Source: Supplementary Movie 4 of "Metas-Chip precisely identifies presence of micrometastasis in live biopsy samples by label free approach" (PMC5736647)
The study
The authors build a microelectrode chip (Metas-Chip) on which single human umbilical vein endothelial cells (HUVECs) each cover a sensing electrode as a "trap". Live, unlabelled biopsy material from breast cancer patients is placed above, and the traps are followed electrically and by microscope to test for invasive cells.

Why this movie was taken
It shows the chip running on a biopsy sample. It is a screen recording of the software replaying recorded data (patient ID 1197; tissue and biopsy method not stated). Six graphs plot electrode response (0 to 1.2) against time, apparently in hours; by the paper's definition 1 means current fully blocked by a spread HUVEC, 0 means an uncovered electrode. Vertical red lines on the graphs appear to be time cursors. A central label names electrode 6; an unstained transmitted-light image of an electrode region can appear beside it. The Diagnosis box carries software messages. The printed clock covers a 4:28:32 h recording. No scale bar in the frames supplied.

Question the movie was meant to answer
After a biopsy sample is added, do the electrical responses and the optical images of the traps change, when, and do they agree?

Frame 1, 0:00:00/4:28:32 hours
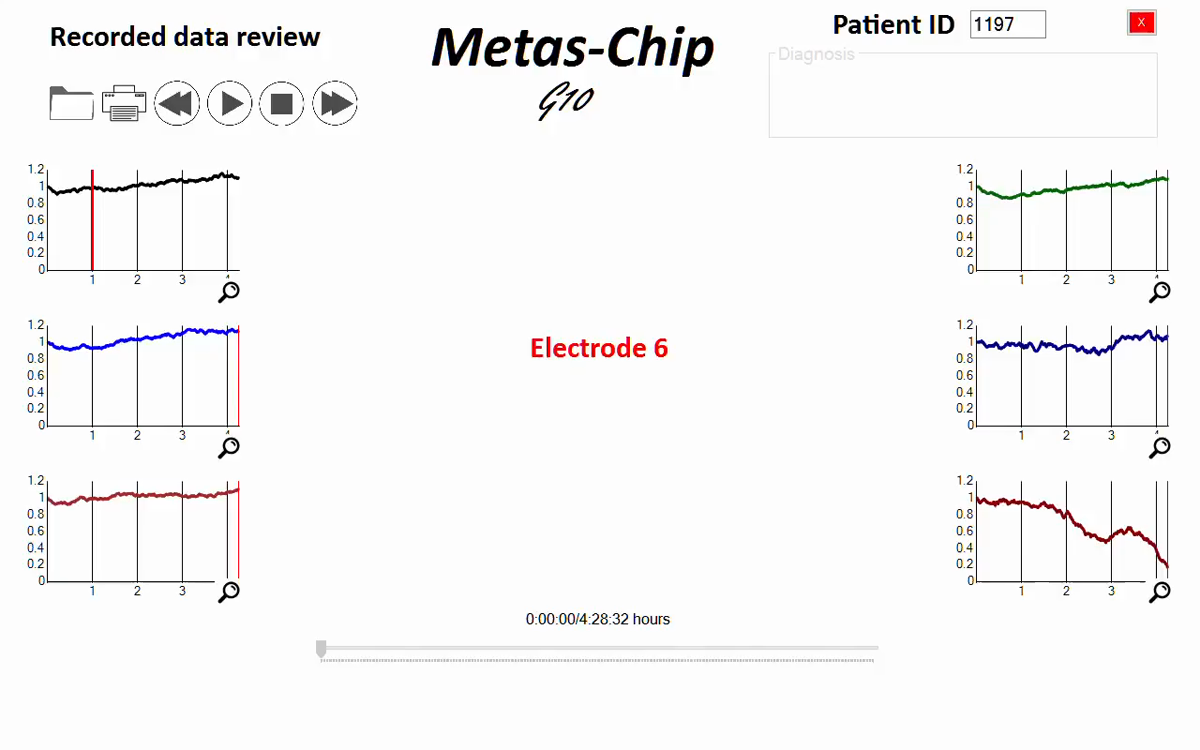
Each trap is a single HUVEC spread over a sensing electrode. Its insulating membrane, held close to the surface by adhesions, blocks current, so the response reports how well the cell covers the metal. In vessels, invading tumour cells can make endothelial cells retract as they cross the lining. The chip asks whether cells shed from the biopsy attack a trap in the same way: a HUVEC that retracts or is displaced should uncover its electrode and pull the response toward 0.

The replay clock stands at zero with no cell image and no diagnosis, but the full recording is already plotted, so the outcome of all six traps can be read. All begin near 1, as expected for covered electrodes. Five HUVECs keep their coverage, most dipping to about 0.9 in the first hour, probably as they adjust to handling, then ending between about 1.05 and 1.12. Since 1 already means full blockage, that late rise could be tighter spreading or a drift of the baseline. One trap behaves differently: it holds at 0.9 to 0.95 until about 1.7 h on the graph, falls to just under 0.5 by 2.9 h, partly recovers to about 0.6, then drops to near 0.2. That HUVEC probably lost contact in steps, briefly re-covering the electrode or being replaced there by another cell. Invasion could explain this, but so could spontaneous migration, rounding, death or detachment; the trace alone cannot decide, and images are needed.

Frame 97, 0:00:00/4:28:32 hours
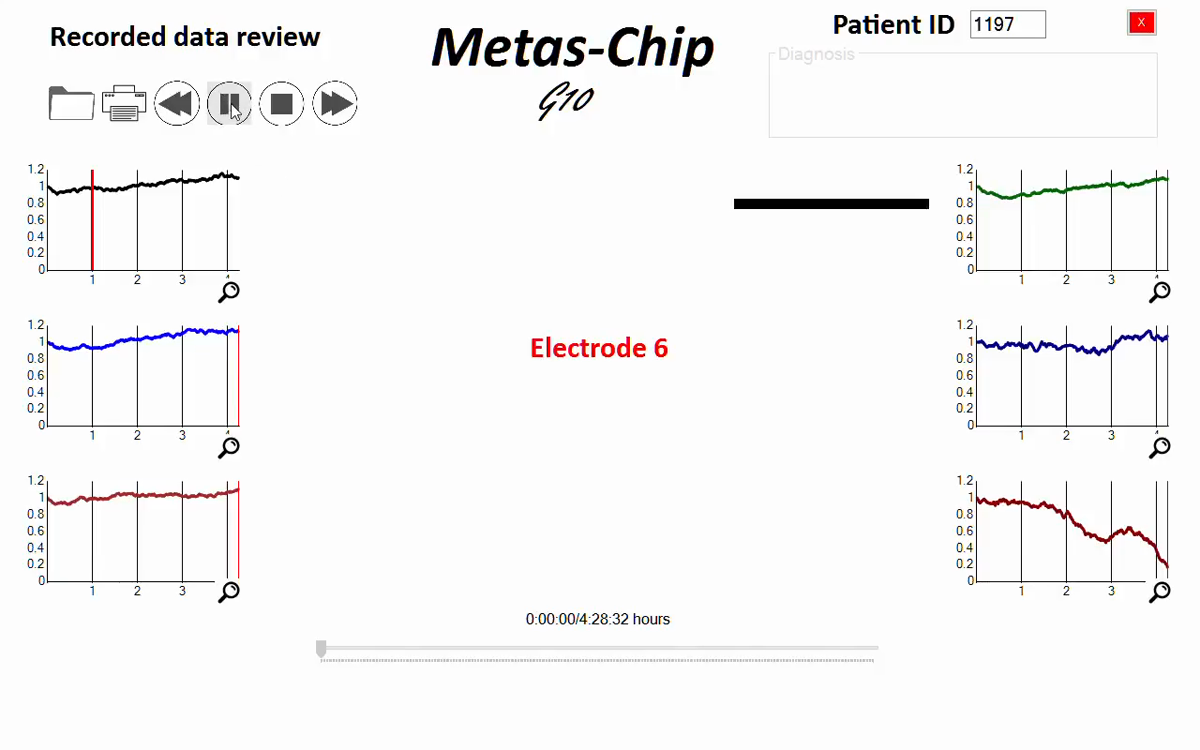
The traps have not changed: playback has just been started, but the clock still reads 0:00:00 and all six response curves are the same as before. A dark bar has appeared beside the electrode 6 label, probably the image panel beginning to load; it shows no cell, so we still cannot see whether the HUVEC on that electrode is spread, or whether any biopsy cell has reached it. The Diagnosis box is also empty. For now, the stepwise loss of coverage on one trap rests on the electrical record alone.

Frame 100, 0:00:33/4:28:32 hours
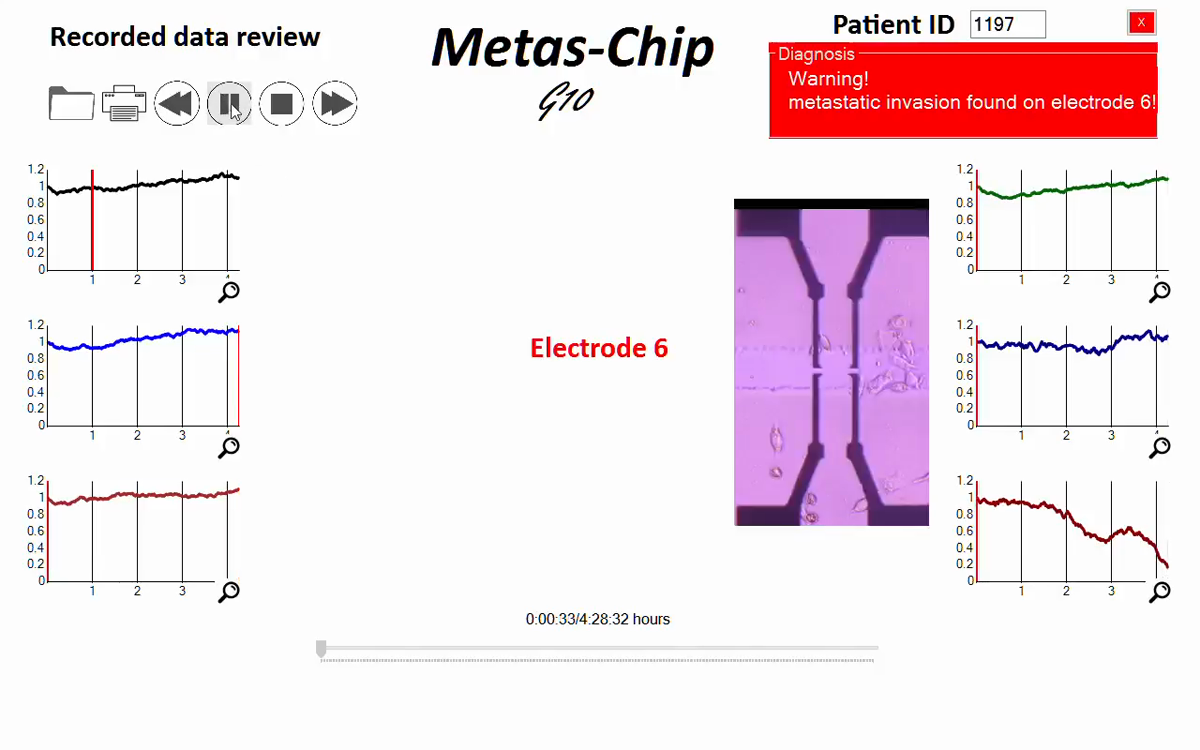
Electrode 6's trap should still be intact: half a minute is too short for a HUVEC to be displaced, and every trace sits near 1 at this cursor position. The invasion warning therefore reflects the already complete recording, not an attack under way now. Electrode 6 is probably the trap that falls to about 0.2, the only one losing coverage.

The first image gives a baseline of the cells. Unstained cells, made visible by refraction at their edges, form a loose cluster of rounded and spindle-shaped cells beside one electrode pair. Cell outlines also show on both flanks of that pair's lower arm just below the gap, and on both flanks of the other pair's upper arm. Those are the places to look for traps: in the group's movie of cell capture, HUVECs settle on the metal arms, within the strip between the two surface lines, rather than in the gap. Each could be one cell straddling the metal, which hides its middle. The cluster lies close enough to the first arm for its cells to reach it by crawling, but without a label HUVECs and biopsy cells cannot be told apart.

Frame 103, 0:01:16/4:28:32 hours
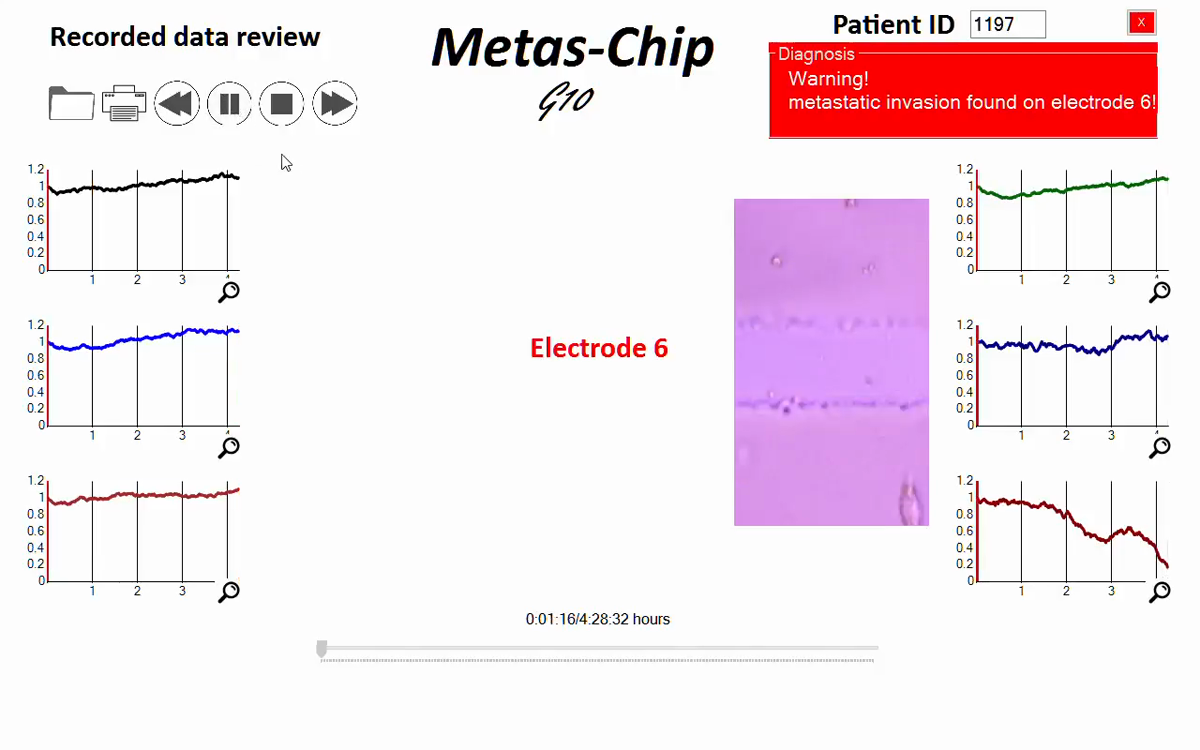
The traps have no visible response in this interval: about 43 seconds have passed, the curves are the same stored record, and the cursor for the failing trap still sits where its HUVEC gives a response near 1.

The image has moved to the surface beside the electrodes, at roughly twice the magnification, so the missing metal and cell cluster are a change of view, not cell loss. The spindle-shaped cell at the edge of the view is probably the one seen lying apart from the electrodes in the previous image, since it keeps its place relative to the surface lines. A faint, blurred oval body shows at the opposite edge, so this surface is not empty. The spindle-shaped cell remains elongated and tapered, as an attached cell would, with no detectable migration. Crawling cells typically cover only micrometres in a minute, so this is expected, and whether it is a HUVEC or a biopsy cell is unknown. With the electrodes out of view, this image can neither support nor contradict the invasion warning.

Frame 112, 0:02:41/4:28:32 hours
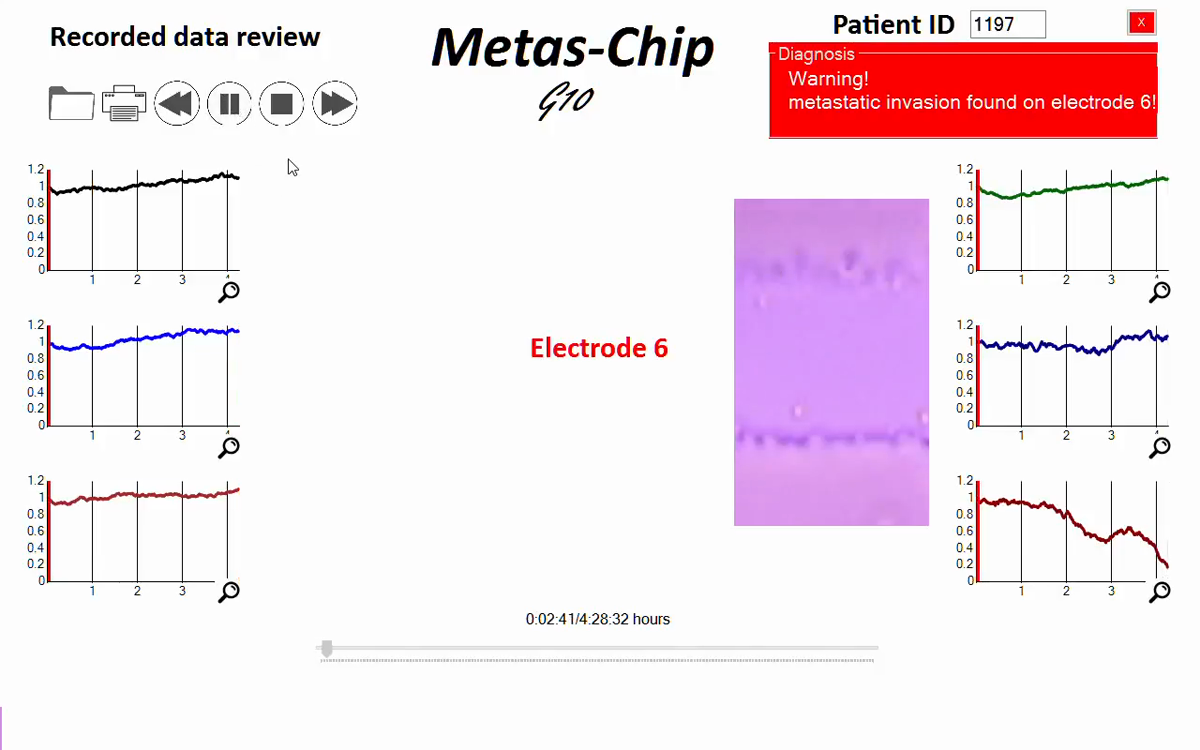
The trap is still in its early, covered state: only 85 seconds have passed, the traces are unchanged, and the cursor for the failing trap sits where its response is still close to 1. In the stored record its HUVEC does not lose coverage for well over another hour.

The spindle-shaped cell has left the image because the view has slid along the surface and enlarged again, so its absence says nothing about migration or detachment. Small particles and the faint, blurred oval body shifted together with the surface, so they show no clear movement of their own. The oval could be a thinly spread cell, which refracts little light, or a rounded cell or debris out of focus; neither HUVEC nor biopsy identity can be assigned.

No electrode, cell contact or HUVEC retraction is visible, so the image still offers no test of the invasion warning.

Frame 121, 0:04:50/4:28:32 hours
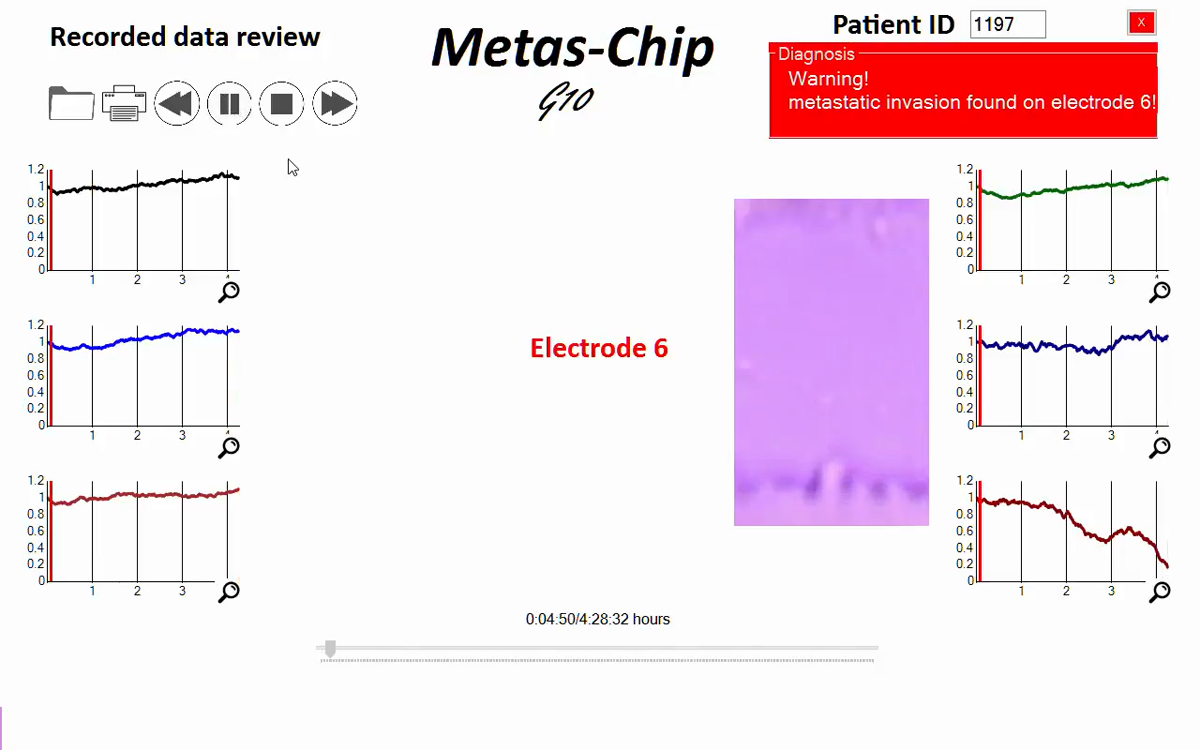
Electrode 6's HUVEC is probably still spread and adherent: just under five minutes into the record, the cursor on the failing trace, probably this trap's, sits near 0.95. Several other traps are also slightly below their starting values. A small early dip shared across traps suggests a response to sample addition, medium or temperature rather than a local attack by invasive cells, which should affect individual traps at different times.

The image shows no cell migration or retraction. The small particle kept its place relative to the surface line as the view slid and enlarged, then passed out of the field, as did the faint oval. A bright, dark-flanked bump has come into view on the line. It moves with the surface, so it is attached there or part of the chip. It could be a rounded cell, debris or an irregular pattern edge, and without a label or resolved cell outline it cannot be counted as an invader. Optical agreement with the warning remains untested.

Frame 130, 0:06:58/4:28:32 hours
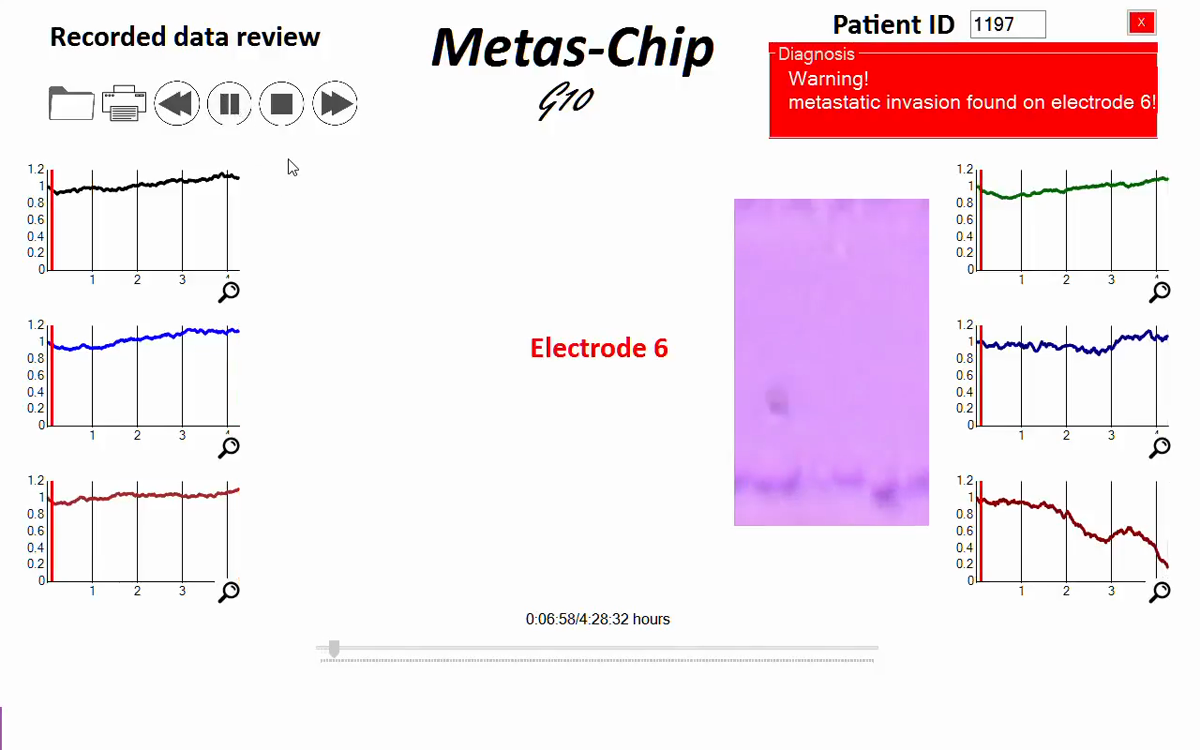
The failing trap, probably electrode 6, is still in its covered phase: about seven minutes in, its cursor sits near 0.95, as it did two minutes earlier, and no trap shows an abrupt loss. A HUVEC that keeps its adhesions would hold the response at this level.

The bright bump has gone and a small grey oval body now lies above the surface line, about two to three electrode widths from it, but this is not evidence of a cell arriving. The pattern along the line has also changed, so the view has moved on to a different stretch of surface. The oval is probably the small speck already present at about that distance from the line in the baseline image. It has the soft outline expected of a rounded or out-of-focus cell, though debris fits too, and it shows no protrusion or contact with a trap. Without an electrode in view, optical agreement remains untested.

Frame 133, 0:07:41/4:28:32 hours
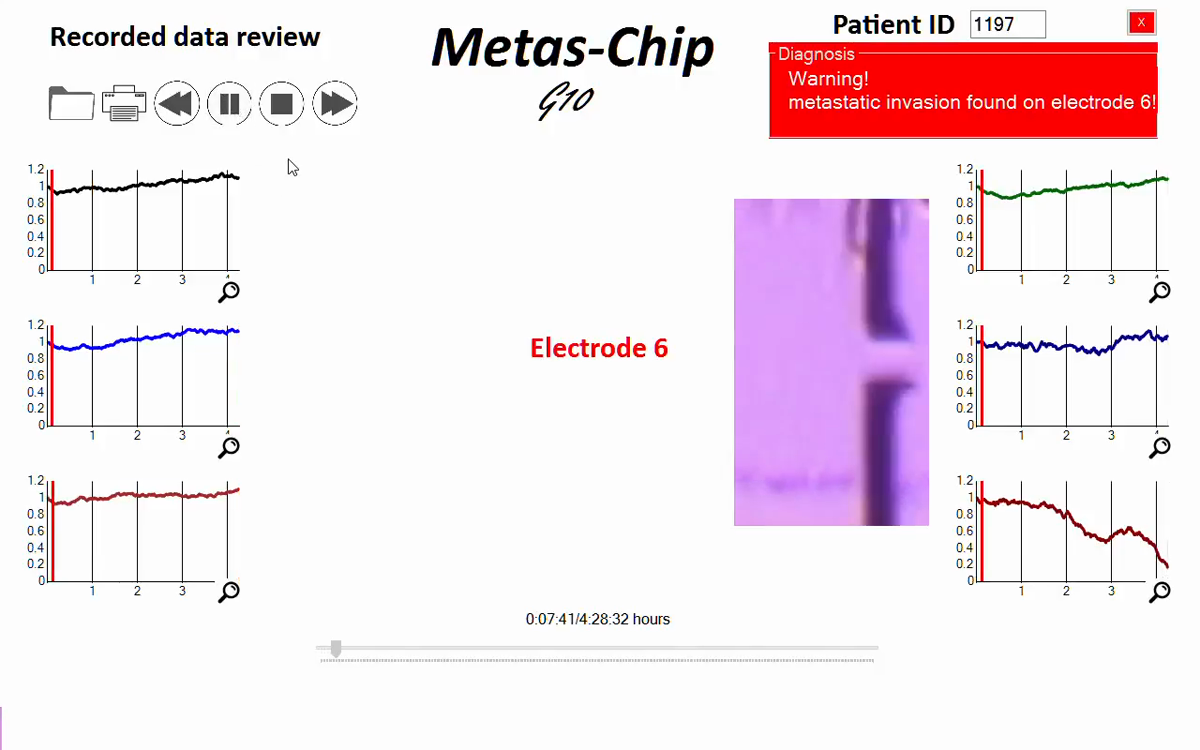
Electrode 6's HUVEC is probably still covering its electrode: 43 seconds on, the cursor on the failing trace, probably this trap's, remains near 0.95, and no trap has an abrupt loss.

The view has slid to an electrode pair, and the direction in which its tips flare identifies it as the pair away from the cell cluster. An elongated, dark-rimmed outline flanks the upper arm on both sides, some distance from the gap. It matches the cell outlines seen at the same place in the baseline image, so it has stayed put for seven minutes. It is probably one cell, or two, lying across the metal, which hides its middle; in the group's capture movie HUVECs sit on the arms in just this way, so it could itself be a trap.

No rounded body or retracting edge lies in the gap. That says little, because HUVECs are captured on the arms and the gap can be empty beside a covered electrode. The image shows no contact with this cell by a biopsy cell.

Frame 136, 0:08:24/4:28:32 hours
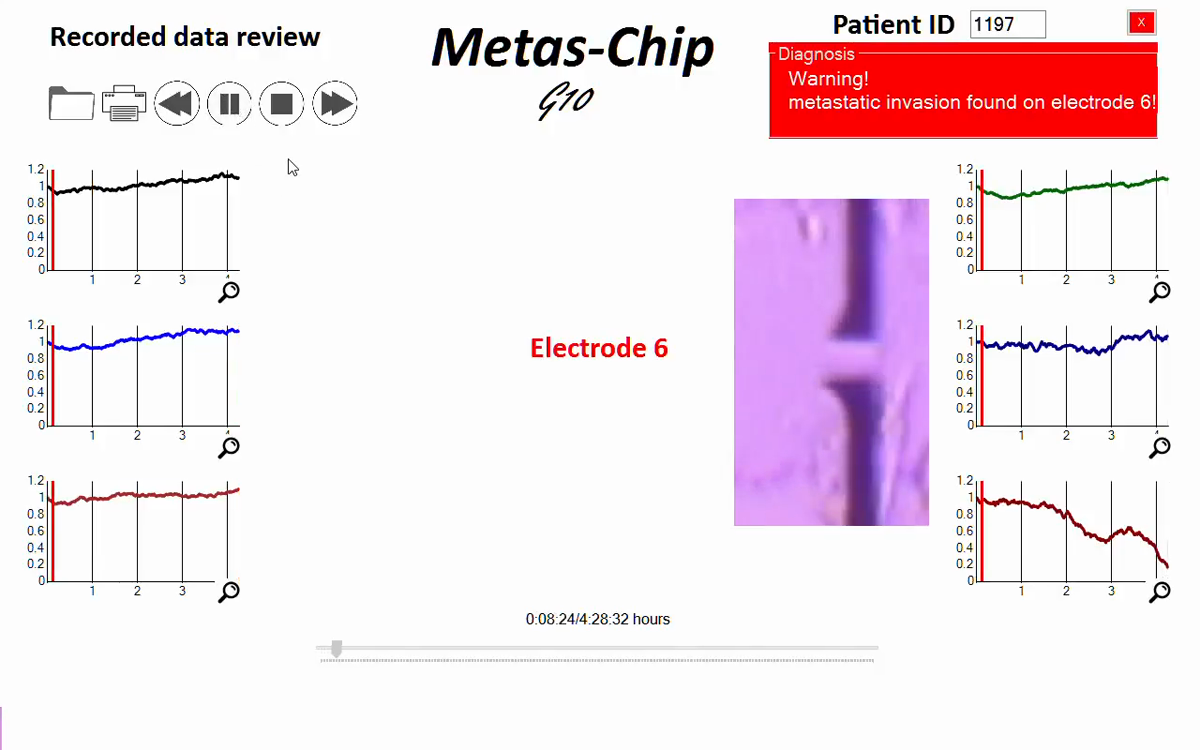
Electrode 6's HUVEC is probably still holding its coverage: 43 seconds on, the cursor on the failing trace, probably this trap's, stays near 0.95.

The view has moved to the pair beside the cell cluster, shown by tips that flare the opposite way, so the cell on the previous arm has not detached or crawled off. Here cell outlines flank the lower arm on both sides: a granular one against the metal on one side, and a slender, pale-edged one on the other whose tapered end points toward the gap but stops short of it. They match the outlines on this arm in the baseline image. They could be two cells, or the two flanks of one spread cell straddling the arm, which is where HUVECs lodge in the group's capture movie. That makes this cell a good candidate for the trap itself, though no label confirms it. A small refractile body, a rounded cell or debris, sits apart from the upper arm and was also there at baseline.

Nothing crosses the gap, and no margin is seen retracting from the lower arm.

